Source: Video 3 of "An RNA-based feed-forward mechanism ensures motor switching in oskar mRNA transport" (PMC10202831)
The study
The authors examine how microtubule motors moving oskar messenger RNA particles (RNPs) are regulated in the Drosophila egg chamber, and what the RNA-binding proteins Staufen and Egalitarian do in this.

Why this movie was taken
It is the control for a companion movie of oocytes in which Staufen is knocked down by RNAi. A living stage 9 oocyte expressing a control RNAi (against the white gene) in the germline is filmed by confocal microscopy. oskar RNA carries MS2 repeats bound by MCP-EGFP, so the single signal shown reports tagged oskar RNA. It is colour-coded by intensity: blue for dim particles, yellow for bright ones. Two regions of the same oocyte are shown side by side: anterior (left) and posterior (right). Frames were taken at 3.3 per second (about 0.33 s apart); the printed clock runs from 0.0 to 65.7 s. Playback is stated as 40 frames per second. Scale bar 5 µm.

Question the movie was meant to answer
How are dim and bright oskar particles distributed in the anterior and posterior regions of a control oocyte, and what movement, if any, can be seen by confocal imaging?

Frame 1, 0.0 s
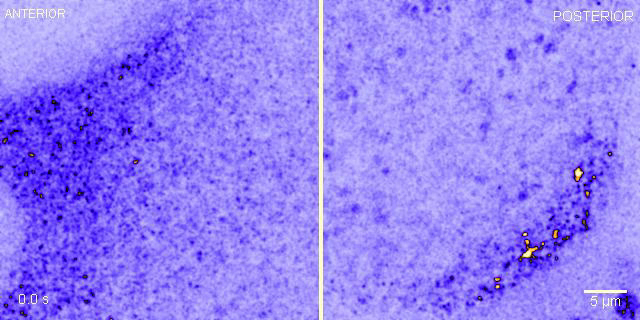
The germline is sorting oskar mRNA along the oocyte's long axis. From other work, nurse cells transcribe oskar, and dynein, linked to the RNA by Egalitarian and BicD, carries it into the oocyte. There, kinesin-1 takes RNPs toward microtubule plus ends, which are weakly biased toward the posterior. The RNA is then anchored at the posterior cortex and translated into Oskar, which assembles the germ plasm and so specifies the abdomen and future germ cells. Staufen, an RNA-binding protein needed for this localization, is present here, making this the baseline for asking how its loss changes motor activity.

At this moment the oocyte holds two oskar populations. Anteriorly, many dim RNPs crowd near the margin and thin out toward the interior, with only scattered brighter puncta; these are probably small particles that entered recently or have yet to be carried away. Posteriorly, RNPs form a cortical crescent containing the brightest bodies, some irregular and about 2 µm across. These probably contain many RNA copies, though neighbouring RNPs too close to resolve would look similar. Few bright particles lie in the cytoplasm between, so posterior enrichment is already established. A single frame cannot show whether any RNP is moving or anchored.

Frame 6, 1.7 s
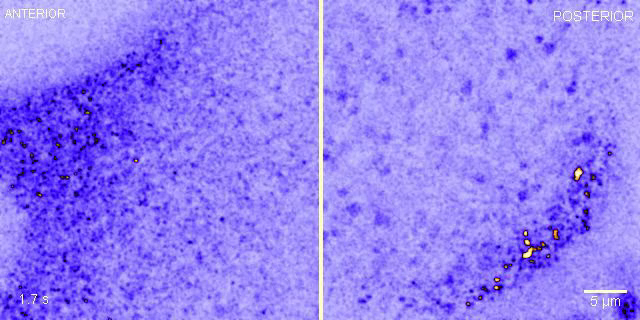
The posterior cortex is holding its largest oskar bodies in place: over 1.7 s the two brightest stay put while smaller puncta around them brighten, fade or shift slightly. This fits anchoring, which in other work depends on cortical actin and Oskar protein, but the interval is too short to prove it. The broad, dim bodies in the nearby cytoplasm, whose identity is uncertain, also barely move, so bulk streaming is not visibly carrying material here.

Anteriorly, the dense population keeps its overall shape while individual puncta change brightness from frame to frame, mostly as detection noise around the brightness threshold would make them; slight jiggling of small RNPs may add to it. One brighter RNP at the inner edge of this population stays almost still, varying mainly in intensity. No directed run can be followed. In other work running oskar RNPs average about 0.47 µm/s (PMC2585615), so a run lasting the whole interval would cover about 0.8 µm. In this crowded pool a dim RNP moving that far could be missed, so motor transport is not excluded.

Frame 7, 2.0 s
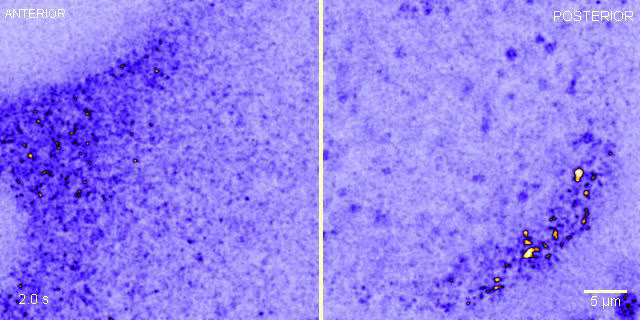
Most anterior oskar RNPs are holding their sites, although their brightness jumps within a single 0.33 s step. The close pair deep in the dense region dims but a signal stays at its site, and a bright RNP next to it persists. Most of the puncta seen over the first 2 s recur within about a quarter of a micrometre. The one-step losses and gains are no larger than those of equally bright signal in the fixed posterior crescent, so detection noise around the brightness threshold explains most of them. Particles diffusing fast enough to leave focus within one step would look like noise and cannot be excluded, but they are not needed. The isolated RNP at the inner edge also stays in place, as expected for large, tethered or confined particles. A running motor would move an RNP only about 0.15 µm in one step, too little to judge.

At the posterior, the largest bodies again hold their positions while small neighbours only flicker, as expected if they are anchored or too bulky to diffuse far. No net transport between the two pools is visible.

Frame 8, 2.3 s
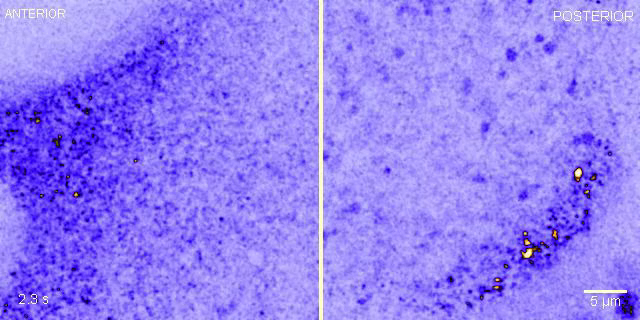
The anterior oskar pool stays put as a whole, and so do most of its members, while their detected brightness fluctuates. A bright RNP near its outer side and those along the upper margin drop below the bright level, while another brightens deeper in, within about 0.3 µm of a dimmer pair. It could be one of that pair coming into focus or the two overlapping, but one step cannot show a run. Changes of this size between neighbouring frames also occur in the fixed posterior bodies, so detection noise is the simplest reading. RNA loss in 0.33 s is implausible.

Many anterior RNPs, including the isolated one at the inner edge, reappear at nearly the same sites. That recurrence is hard to explain by noise alone, so these are real, slowly moving or confined particles.

At the posterior cortex, the largest bodies again hold position while smaller neighbours change brightness, adding modest support for anchoring.

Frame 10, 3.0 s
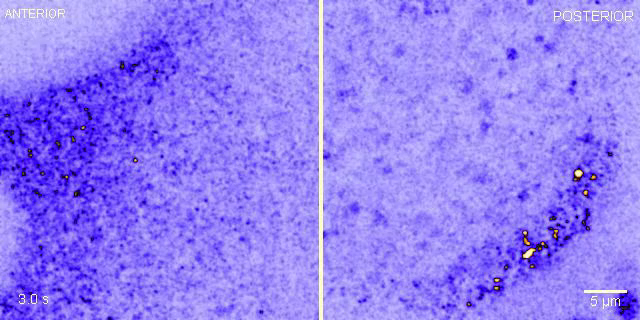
Anterior oskar RNPs are confined rather than being carried. The isolated RNP at the inner edge of the dense pool stays bright and shifts by no more than about 0.1 µm in 0.7 s, and a bright RNP deeper in the pool holds its site equally well while dimming. A run at the speeds reported for oskar should have moved either one about 0.3 µm within the plane, so neither was visibly running. They may be tethered, waiting for an active motor, or too bulky to diffuse far.

Several anterior puncta that dropped out at 2.3 s, including one on the upper margin, are bright again at their old sites by 3.0 s. They had therefore stayed there, hovering around the limit of detection. One near the inner edge appears at 2.6 s and is gone by 3.0 s, probably for the same reason or after crossing the focal plane.

At the posterior cortex, the largest bodies and several small neighbours keep their positions. Changes in outline and the flicker of other puncta show no clear delivery or fusion.

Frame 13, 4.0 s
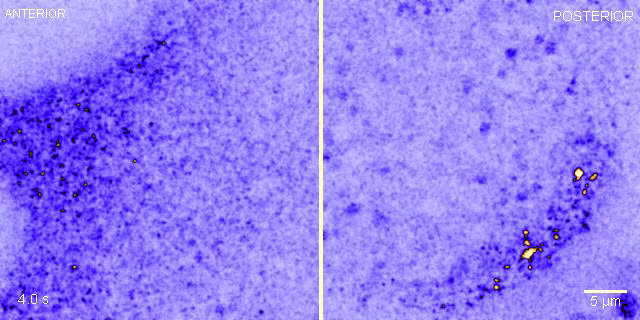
Several anterior oskar RNPs are staying confined for a full second. The isolated RNP at the inner edge remains within about 0.1 µm, dimming at 3.6 s and recovering by 4.0 s, and one deep in the dense pool holds its site equally well while its brightness rises and falls. Sustained kinesin-1 travel should have carried them nearly half a micrometre by now, so their brightness changes probably reflect slight axial jiggling or noise rather than transport.

Other bright signals last only briefly without showing that their RNPs moved. One at the upper margin holds from 3.0 to 3.6 s, then fades. A signal nearly 2 µm away at 4.0 s lies where one was already bright at 1.7 s, so it is a separate particle; linking the two would also require over 5 µm/s, far beyond motor speeds.

At the posterior cortex, the two largest bodies remain in place. A small neighbour of one looks more elongated, but this does not exceed earlier flicker, and no RNP visibly arrives to join the crescent.

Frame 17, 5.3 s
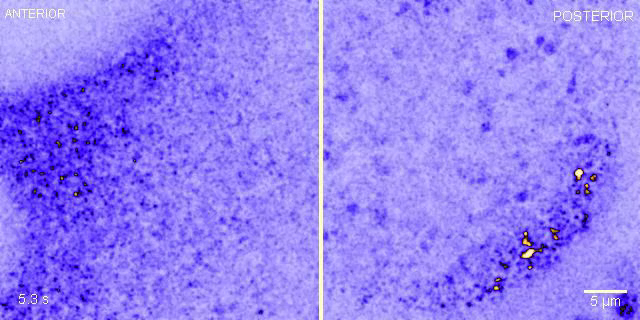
The oocyte is holding some oskar RNPs in place at both ends. Anteriorly, three particles can now be followed through the interval: the isolated RNP at the inner edge, the one deep in the dense pool, and another near the pool's lower border. Each stays within about 0.2 µm over 1.3 s, though the isolated one dims by the end. A steady kinesin-1 run in this plane should have exceeded that, so they are probably tethered, held in the crowded cytoplasm, or pausing between runs.

A second RNP near the inner edge brightens from 4.6 to 5.0 s, but a dimmer signal was already close by, so slight refocusing explains it better than arrival.

In the posterior crescent, the largest bodies remain fixed. Small neighbours change outline, and one pair beside the lower body appears more joined. They may jostle or overlap below resolution; neither fusion nor delivery is established.

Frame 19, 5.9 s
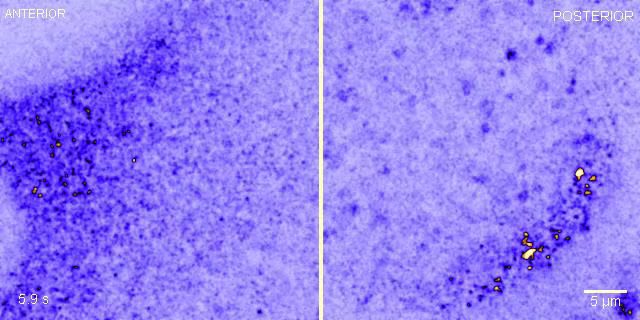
Several anterior oskar RNPs are confined rather than running, and their brightness changes without matching movement along the plane. The isolated RNP at the inner edge recovers from its dimming and becomes the brightest anterior particle by 5.9 s, yet stays within about 0.1 µm. Noise or a slight drift in depth back to best focus explains this; gaining RNA that quickly is unlikely. The RNP deep in the dense pool also holds its site, and a pair near the outer lower border brightens while keeping its spacing of roughly 0.8 µm.

The RNP followed earlier at the lower border dips for one frame at 5.6 s and is back at its site by 5.9 s, now looking like two close puncta. It therefore most likely stayed there and flickered.

In the posterior crescent, the largest bodies remain fixed. An elongated neighbour now looks like separate puncta, which fits unresolved RNPs jostling; neither release nor delivery is established.

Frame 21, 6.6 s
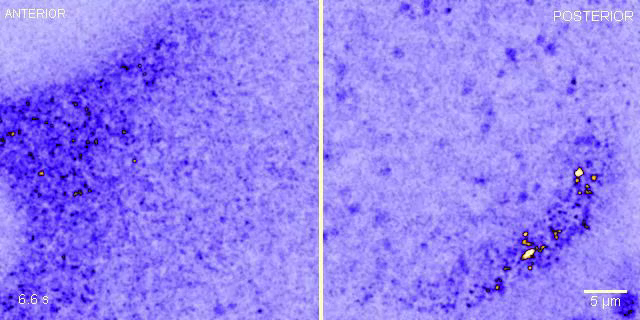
Most of the bright anterior oskar RNPs are held near their sites, while their signals rise and fall around the limit of detection. The isolated RNP at the inner edge stays within about 0.1 µm as it dims, and a neighbour closer to the pool and one at the lower border also keep their sites.

The pair near the outer lower border fades at 6.6 s as a bright RNP appears about 2 µm away. Linking them would take about 6 µm/s, far above kinesin-1 speeds, and a dim signal was already at the new site, so a separate RNP probably came into better focus. Two RNPs seen near the upper margin at 6.3 s remain close to their sites at 6.6 s, which favours real particles over noise.

In the posterior crescent the largest bodies stay fixed and small neighbours flicker, with no resolvable arrival.

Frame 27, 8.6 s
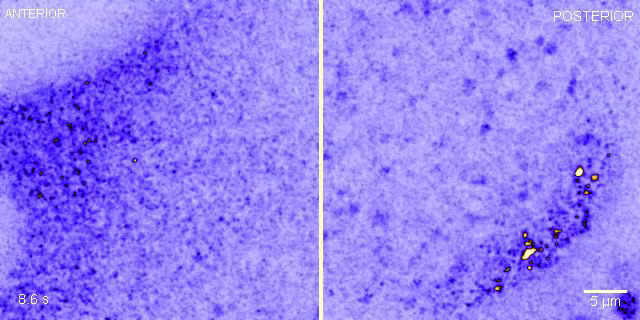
The oocyte still confines several anterior oskar RNPs, now for long enough to separate them from noise. One RNP in the lower part of the dense pool holds its site within about 0.1 µm throughout the 2.0 s, while another, about 2 µm away, is traceable from 6.9 s. The RNP that brightened 2 µm from the pair at 6.6 s fades, then recurs at the same site, supporting my view that it was a separate particle. Steady in-plane kinesin-1 travel should have moved these RNPs about a micrometre, so they are probably tethered, crowded or stalled, with noise or axial jiggling changing their brightness.

The isolated inner-edge RNP shows no measurable displacement in these 2.0 s and has shifted only about 0.1 µm since the start. Such fixity fits tethering; the small shift makes a fixed detector defect less likely without excluding it.

In the posterior crescent, the largest bodies remain fixed as small neighbours flicker. A dim punctum appears above them at 8.6 s, without a traceable approach, so delivery is not shown.

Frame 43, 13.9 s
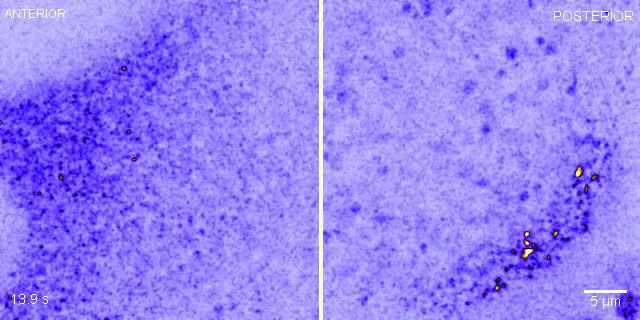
The oocyte keeps many anterior oskar RNPs confined for more than 5 s. One in the lower part of the dense pool recurs within about 0.2 µm of the same site, faint at 8.6 s and the brightest anterior RNP at 12.9 and 13.9 s. Others at the lower border and upper margin drop out and return to their sites, and nearly half of the anterior puncta present in the first 3 s can still be found close to their sites at about 13 s. Sustained in-plane kinesin-1 transport should have moved them 2 µm or more, so tethering or crowding is more likely. The isolated inner-edge signal dims, flickers near detection and has now shifted about 0.25 µm since the start, so it is a slowly creeping RNP rather than a fixed detector defect.

One inner-edge RNP, near its site since about 5 s, creeps about 0.5 µm inward between 11.2 and 13.9 s. It stays faintly visible throughout, so it is probably the same particle. Diffusion within a confined space or a brief motor step would both fit, and this is too short to call a run.

At the posterior cortex, the largest bodies remain fixed. The dim punctum seen above them at 8.6 s was gone by 9.6 s, so it gives no evidence of delivery.

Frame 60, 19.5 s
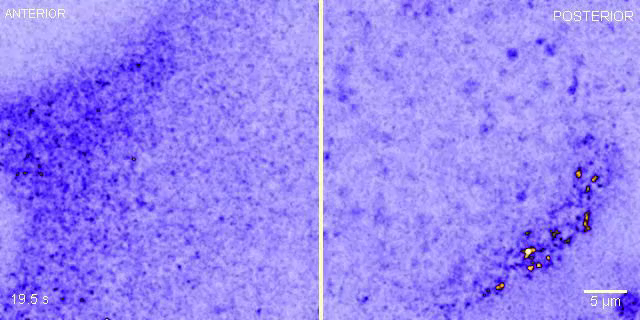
A small oskar RNP is now probably being carried along the cytoplasmic side of the posterior crescent. It leaves the inner side of the upper group at about 15 s and heads toward the lower group, covering about 2 µm by 19.5 s. Its speed, near 0.5 µm/s, matches the 0.47 µm/s average reported for running oskar RNPs (PMC2585615), so a microtubule motor is likely. It is dim and flickers, and which motor acts cannot be told.

The crescent's framework stays in place meanwhile. The large lower body holds position, but two RNPs on its inner side fade from about 17.5 s. One on its outer side brightens at a site where a dim signal already lay, and a cortical cluster between the two main groups becomes a bright streak about 2 µm long. The upper body dims without moving. Losses and gains occur together, so a small focus shift or axial jiggling of tethered RNPs is more likely than delivery or release.

Anteriorly, the RNP followed in the lower dense pool drops out, and the one that crept inward stays near its new site at 14.9 s. The isolated inner-edge RNP flickers near detection, still at its site.

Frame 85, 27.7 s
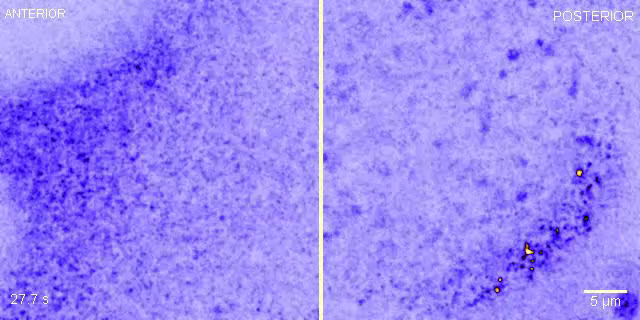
The posterior crescent releases one of its held oskar RNPs and moves it. A bright RNP about 2 µm inward of the large lower body had kept its site within about 0.3 µm since the start. At about 20 s it sets off along the inner side of the crescent toward the upper body's end. It travels about 1.6 µm by 24.4 s, near 0.4 µm/s, then pauses until 27.7 s, leaving its old site empty. Defocus or a neighbour brightening would not give this stepwise path, so active transport, probably by a microtubule motor, is the best reading. The dimmer RNP running from the upper group continues the opposite way until about 22 s, then fades.

The other main bodies stay anchored. The large lower body and the upper body hold their sites, and the upper one recovers after dimming near 22 s. The cortical streak dims in place. A small punctum appears beside the crescent's lowest body from 25.1 s, without a traceable approach.

Anterior RNPs lose nearly all their bright signals by 27.7 s, though the dim pool keeps its shape; the isolated inner-edge RNP also drops below the bright level but stays detectable at its site. Gradual photobleaching of MCP-EGFP explains this better than RNA loss.

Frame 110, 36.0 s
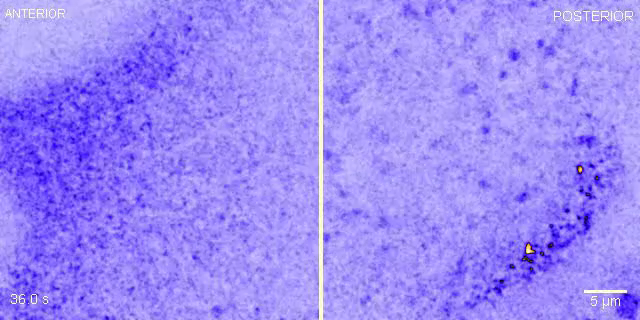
The oocyte is transporting an oskar RNP through the posterior crescent. The RNP released earlier resumes at about 28 s and travels another 3 µm, at roughly 0.45 µm/s, past the puncta between the two main groups and toward the cortical cluster. By about 35.5 s, some 5 µm from its origin, it becomes too dim to follow, almost 2 µm short of that cluster, so delivery is not shown. A pause followed by a renewed straight run is typical of motor-driven cargo; polarity, and so the motor, cannot be read here.

A second, dim RNP beyond the crescent's upper end, stationary until 29.4 s, moves about 1.3 µm away from the crescent by 33.7 s, near 0.3 µm/s, and then stops. Not all movement therefore leads toward the pole's RNA.

The large lower body stays within about 0.2 µm, its lobes changing outline as closely packed RNPs jostle. The upper body is steady until about 34 s, then shifts about 0.3 µm away from the lower body by 36.0 s, which a flexing tether could allow. The crescent's lowest body dips at 28.7 s, then recovers and fades again, so it flickers in place.

The anterior dim pool keeps its shape, with almost no bright RNPs returning.

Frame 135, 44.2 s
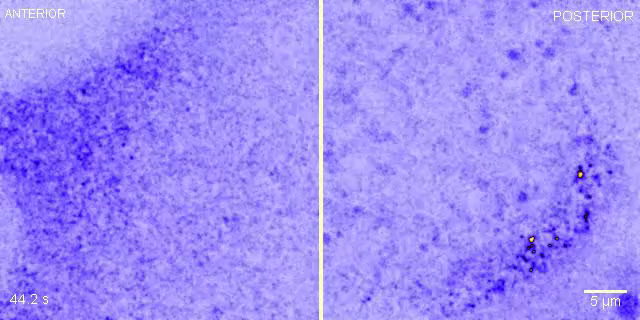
The two main posterior oskar bodies shift within the crescent, so they are not rigidly fixed. The upper body reverses: after its small excursion away from the lower body it returns about 0.6 µm by 41 s, ending only about 0.25 µm past its earlier site. Such back-and-forth motion, near 0.1 µm/s, fits a body swinging on a tether. The lower body's core instead creeps about 0.4 µm inward by 41.6 s. It then moves faster, near 0.4 µm/s, and shrinks, lying about 1.1 µm inward and toward the upper body by 44.2 s, with dim puncta left near its old site.

A nearby cytoplasmic body moves much less, so this is not simple sideways drift of the oocyte. The lower core shifts in small, continuous steps, which favours real movement, perhaps a motor or slack tether pulling part of the body away, but defocus of the rest may exaggerate it.

In the cytoplasm beside the crescent, a dim RNP probably runs about 2.5 µm toward the lower body between 39.7 and 44 s, at 0.5 to 0.6 µm/s, then stops about 2 µm short of it. This again fits motor transport.

Puncta recur at the crescent's lowest end. The anterior dim pool shows no net redistribution.

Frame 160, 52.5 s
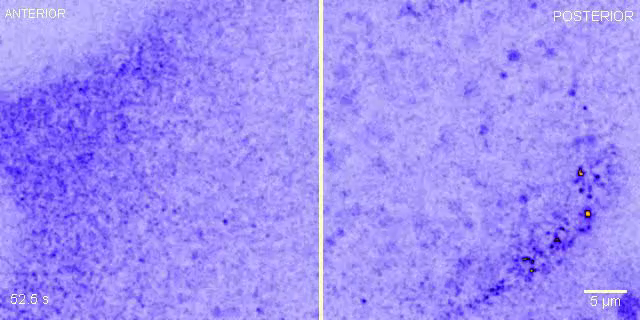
The posterior crescent changes which oskar body dominates, mostly without visible transport. A body on the cortical side, between the two main groups, brightens progressively from a dim signal at 44.2 s to among the brightest by 51.2 s. It stays within about 0.2 µm from 45.5 s onward. Slow refocusing would explain this, but local addition of RNPs too dim to resolve is also possible; no approaching RNP can be followed.

The displaced lower body loses its bright signal by 45.5 s, leaving dim puncta nearby. Its core had shifted continuously before vanishing, so it may have been carried out of the focal plane or broken up below detection; simple defocus remains possible. The upper body wanders back by about 0.25 µm without leaving its place in the crescent, and a smaller RNP between the groups holds its own within about 0.1 µm for 8 s, fitting anchoring.

Anteriorly, the dim pool keeps its shape. One interior RNP lies at the same site at 49.8 and 52.5 s, suggesting confinement rather than a run.

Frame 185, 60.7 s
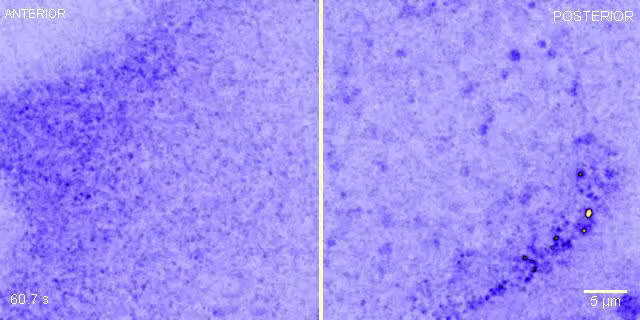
The posterior cortex keeps its oskar bodies anchored while their brightness shifts from one to another. The cortical-side body that rose earlier brightens and enlarges further, becoming the dominant body, yet stays within about 0.2 µm for 8 s. The upper body, almost 5 µm away, also holds its site but dims from about 56.8 s. Such opposite changes rule out uniform bleaching as the whole explanation and fit a slight tilt in focus or axial jiggling. Local RNA addition to the dominant body remains possible, but no RNP is seen approaching it.

A smaller RNP about 2 µm along the crescent brightens gradually at a site where dim signal already lay, so refocusing explains it better than delivery. Lower in the crescent, an RNP peaks at 58.1 to 59.4 s and dims again in place, while a close arc of RNPs keeps its arrangement, further favouring anchoring.

Anteriorly, the dim pool keeps its shape. The interior RNP seen at 52.5 s fades below the bright level by 53.8 s, but a faint signal stays within about 0.3 µm of its site to 60.7 s, so it is confined rather than lost.

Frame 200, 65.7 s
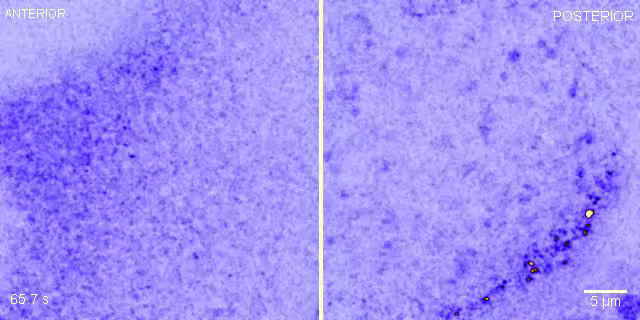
The posterior cortex ends the movie still holding oskar bodies in place while brightness shifts along the crescent. The dominant body stays within about 0.1 µm for 5 s. The upper body fades in place after 62.4 s, as RNPs in the lower arc brighten from 61.4 s onward, followed by puncta toward the crescent's lowest end. This sequence lies along the cortex, but no RNP travels it, so a slowly tilting focal plane explains it better than transfer of RNA. The RNP beside the dominant body becomes lobed, then looks like separate puncta, fitting crowded particles jostling.

Anteriorly, the dim pool persists. The isolated inner-edge RNP is bright enough to see again and stays within about 0.1 µm from 62.4 to 65.7 s. It has crept only about 0.6 µm since the start, so it was confined throughout.

Over the whole movie, this control keeps its brightest oskar bodies at the posterior cortex and mostly dim RNPs anteriorly. Most RNPs stay near their sites, but a few near the crescent run, most clearly the one released at about 20 s that covered some 5 µm. In other work about 13% of oskar RNPs run in any 5 s (PMC2585615), so further runs of dim RNPs may be missed. What Staufen contributes requires the knockdown.

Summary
The oocyte localizes oskar by moving RNA to its posterior and retaining it there. In other work, dynein brings oskar in from nurse cells, kinesin-1 biases it posteriorly, and cortical anchoring holds it. At 0.0 s this control already has a dense anterior pool of mostly dim RNPs and a posterior cortical crescent containing the largest, brightest bodies. Many anterior puncta keep their sites for seconds while detection noise makes them flicker; nearly half of those seen in the first 3 s are still near their sites at about 13 s. Almost all anterior bright signals are lost by 27.7 s, while the dim pool persists, fainter. The pool in the companion knockdown oocyte fades similarly, so bleaching is likelier than RNA loss. Posterior bodies mostly hold their sites, but one RNP leaves its site at about 20 s and travels some 5 µm along the crescent by 35.5 s, pausing from 24.4 to 27.7 s. A few dimmer RNPs also run. The upper body swings by about 0.3 to 0.6 µm and returns; the lower shifts about 1.1 µm inward between 36.0 and 44.2 s and is lost by 45.5 s. A cortical-side body then brightens in place and dominates to 65.7 s. No delivery is traceable.

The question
The movie answers distribution clearly and movement in part. Dim oskar particles are dense anteriorly, with small, scattered brighter ones; the largest, brightest particles lie along the posterior cortex (0.0, 3.0 and 8.6 s). Posterior enrichment persists at 36.0 and 65.7 s, after anterior bright signals have nearly gone. Most particles only flicker, jiggle or creep. A minority near the posterior make directed runs of about 1 to 5 µm at 0.3 to 0.6 µm/s: one clear (20 to 35.5 s), one short (29.4 to 33.7 s) and two dim, probable ones (15 to 22 s and 39.7 to 44 s). They differ in direction, and the speeds are close to the 0.47 µm/s average reported for oskar (PMC2585615), so motor transport is likely, though the motor is not identified. No anterior run is traceable, but dim RNPs in that crowded pool could run undetected. Brightness suggests RNA content but also reflects focus and overlap. Staufen's role requires the knockdown.

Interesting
1. An RNP held beside the crescent's lower body for 20 s is released, pauses and runs again, leaving its site empty (high confidence in the movement, moderate in a motor). Posterior retention may thus be reversible: in other work myosin-V anchoring competes with removal by kinesin-1 (PMC7112953). Tracking such RNPs with labelled microtubules, with and without kinesin-1 or myosin-V, would test this. Bodies that brighten in place, as from 44.2 to 60.7 s, might gain RNA, but focus change is likelier.

2. Many anterior RNPs stay confined for seconds. They could be tethered, crowded or awaiting active kinesin-1 (fairly high confidence in confinement, low in cause). Single-particle tracking with labelled microtubules, with and without depolymerization or kinesin-1 loss, would test this.

3. Broad, dim bodies in the posterior cytoplasm keep nearly the same positions from 0.0 to 65.7 s, drifting only about 0.3 µm, so there is little bulk streaming in this plane and flow does not explain the runs (fairly high confidence). Their identity is unknown: they could be autofluorescent yolk, organelles or RNA clusters. Imaging oocytes with MCP-EGFP but no MS2-tagged RNA, and unlabelled oocytes, would identify the signal; tracking inert beads would test the quiet cytoplasm.

